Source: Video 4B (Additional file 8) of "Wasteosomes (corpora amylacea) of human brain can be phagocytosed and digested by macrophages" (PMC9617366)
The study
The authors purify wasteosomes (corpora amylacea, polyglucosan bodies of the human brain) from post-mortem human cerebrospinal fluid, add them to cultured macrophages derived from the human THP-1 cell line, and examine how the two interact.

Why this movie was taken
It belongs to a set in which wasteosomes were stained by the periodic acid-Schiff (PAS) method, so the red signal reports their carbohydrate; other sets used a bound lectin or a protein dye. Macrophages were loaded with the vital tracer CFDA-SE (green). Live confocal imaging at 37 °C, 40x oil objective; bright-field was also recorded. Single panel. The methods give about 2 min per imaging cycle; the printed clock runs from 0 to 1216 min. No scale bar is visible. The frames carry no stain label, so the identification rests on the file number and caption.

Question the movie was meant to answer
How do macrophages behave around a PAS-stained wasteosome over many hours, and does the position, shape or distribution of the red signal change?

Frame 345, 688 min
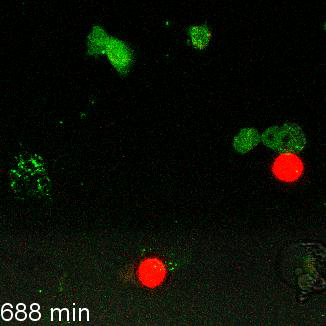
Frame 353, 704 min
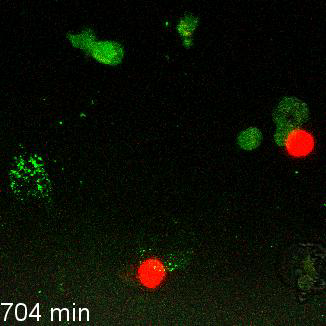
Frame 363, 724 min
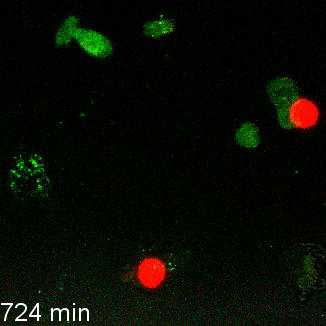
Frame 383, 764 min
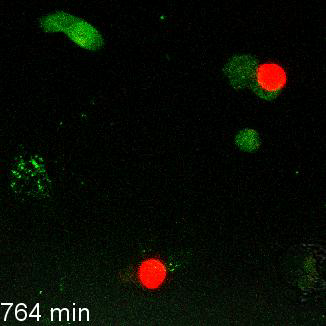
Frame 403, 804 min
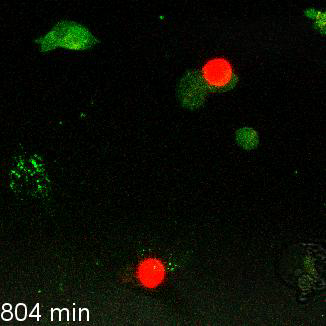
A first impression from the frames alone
The carrier speeds up under load: transport about doubles as the wasteosome becomes wrapped. Seen: the travel figures in the notes form a trend that none of them states. The sphere moves at about 1 diameter in 20 min at 704-724 min, 1.7 in 40 (to 764), 1.8 in 40 (to 804), 1.6 in 36 (to 840), 1.7 in 24 (to 880), 1.5 in 16 (to 896), 3.4 in 40 (to 936), then nearly 3 in 24 as it exits. Before contact the same cells crawled nearly three diameters in well over an hour. The left macrophage and the rounded cell do not accelerate. Known: a bulky cargo would be expected to slow a crawling cell or leave it unaffected. Inference: binding or wrapping may switch the macrophage into a more polarised, persistent migratory state, or the cell may become less adherent once the cargo forms its rear. One cell cannot separate this from chance, crowding, or flow pushing a larger body. Exit and earlier drift moved broadly the same way, so flow is a serious alternative.

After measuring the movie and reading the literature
Cell hauling a waste granule speeds up midway
In one recorded haul, a macrophage towing a brain waste granule nearly doubled its speed about two and a half hours after pickup, at about the time the part of the cell behind the granule disappeared, but the cause is untested and an empty macrophage nearby briefly moved as fast.

The causal claim cannot be tested here, and the replicate went the other way: the late speed-up is one event, and the other PAS haul slows.

A THP-1 macrophage picks up a resting wasteosome at about 684 min and tows it out of the field. Tracked in every decoded frame, the granule moves at 1.2-1.7 px/min after pickup, near 1.4 until 836 min, then ramps to about 2.6 by 892 and stays there. Drift and repeated frames are excluded. So the speed change is real, in 1 of 1 haul, but starts about 150 min after contact.

Around the ramp the cell's shape changes. At 824-856 min cell lies on both sides of the granule; the lobe behind it is gone by 884, leaving the granule as the rear. Speed begins to rise while the lobe is still large, and the slowest moment has a smaller lobe than a faster one, so cause is inferred. Wrapping is unresolved: in-plane coverage falls while speed rises, yet green over the granule rises, which could be cell above or below it or a focus change.

In Video 4A the granule moves at 4.5 px/min with no visible tail, then slows after a tether appears. That fits a drag from behind, judged by eye, but speed later recovers from 0.42 to 1.58 with the tether present. In Video 2A a granule between two cells hardly moves.

Does load raise speed? Neither shown nor refuted. Both PAS carriers outrun their own approach, and loaded medians exceed unloaded ones, but moving carriers were selected and unloaded sets include rounded cells. One unloaded macrophage here reached 3.1 px/min over 20 min, as fast as the loaded peak; none was seen to sustain it.

Flow is a weak rival: the heading turns with the cell leading, and stuck objects stay put. Against that, bright-field shadows pass at the onset, the rounded cell shifts about 5 px then, and the second wasteosome drifted jerkily hours earlier.

Fig. 4B shows this event unmeasured; the text says of 4A that both 'displace together'. Dictyostelium cells towing 20 micrometre beads are slowed moderately, and rear retraction is known to limit speed. What is left as new is one within-haul speed change beside loss of the rear lobe. Many hauls, scored for granule position, with free beads and z-stacks, would test it.

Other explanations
1) Ordinary speed variation (33%): for - one event; one unloaded macrophage in this movie moved 3.1 px/min for 20 min; left macrophage bursts to 1.65. Against - the loaded speed stays above about 2.2 for over an hour; unloaded 20-min windows have a 99th percentile of 1.53 (245 overlapping windows) and unloaded 40-min maximum is 1.22 under strict tracking, against about 2.4 loaded. 2) Load, binding or wrapping switches the cell to a faster state (14%): for - both PAS carriers (2 of 2) exceed their own approach speed; loaded medians are higher (main 1.30 against 0.15 px/min; 4A 0.73 against 0.34), though unloaded includes rounded cells and hauls are selected for movement; green over the granule rises with speed, so wrapping above or below is not excluded. Against - delay of about 150 min after contact; in-plane coverage falls; 4A slows under load; one unloaded cell equally fast briefly. 3) Flow on a bulky body (6%): for - wasteosome 2 moved about 155 px in 96 min at 216-312 in jerky steps with no obvious cell; bright-field shadows cross at 836-860, when the rounded cell shifts about 5 px and the left cell bursts to 1.17. Against - heading turns 90, 146, -157, -142, -136, -119 degrees with the cell leading; wasteosome 2 and ghost stay fixed (both may be stuck). 4) Release from the partner cell at 684-704 may explain the first step, not the ramp (2%). Drift and frame skipping: excluded.

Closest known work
Nearest: PMC6364505 (opened): beads carried by single Dictyostelium cells, 4 +/- 1.5 micrometres/min (62 beads), against 5.5 +/- 2.3 for 313 unloaded cells. Same: a crawling cell tows a large particle with modest effect on speed. Left as new: a within-haul speed change in one human macrophage, coincident with loss of the rear lobe. PMC6863396 (passages opened): caveolin-1 knockdown cuts rear movement and speed in 3D; same principle, no cargo, cancer cells. PMC5863766: opening only, not opened. PMC9617366 (source): joint displacement only. Searches 23, 30, 36 showed no towing-speed measurement in macrophages in titles and openings; absence from print not established.

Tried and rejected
Drift and repeated frames: excluded. In-plane wrapping as driver: coverage falls as speed rises, but green over the disc rises, so wrapping in depth stays untested. Loaded faster than unloaded: strict tracking seemed to support it; looser tracking and frames found one unloaded cell at 3.1 px/min for 20 min, so a load effect is neither shown nor refuted. Late acceleration in 4A: reversed. Flow: nearby stuck objects do not move, but the rounded cell shifts about 5 px at onset; no free bead to test it.

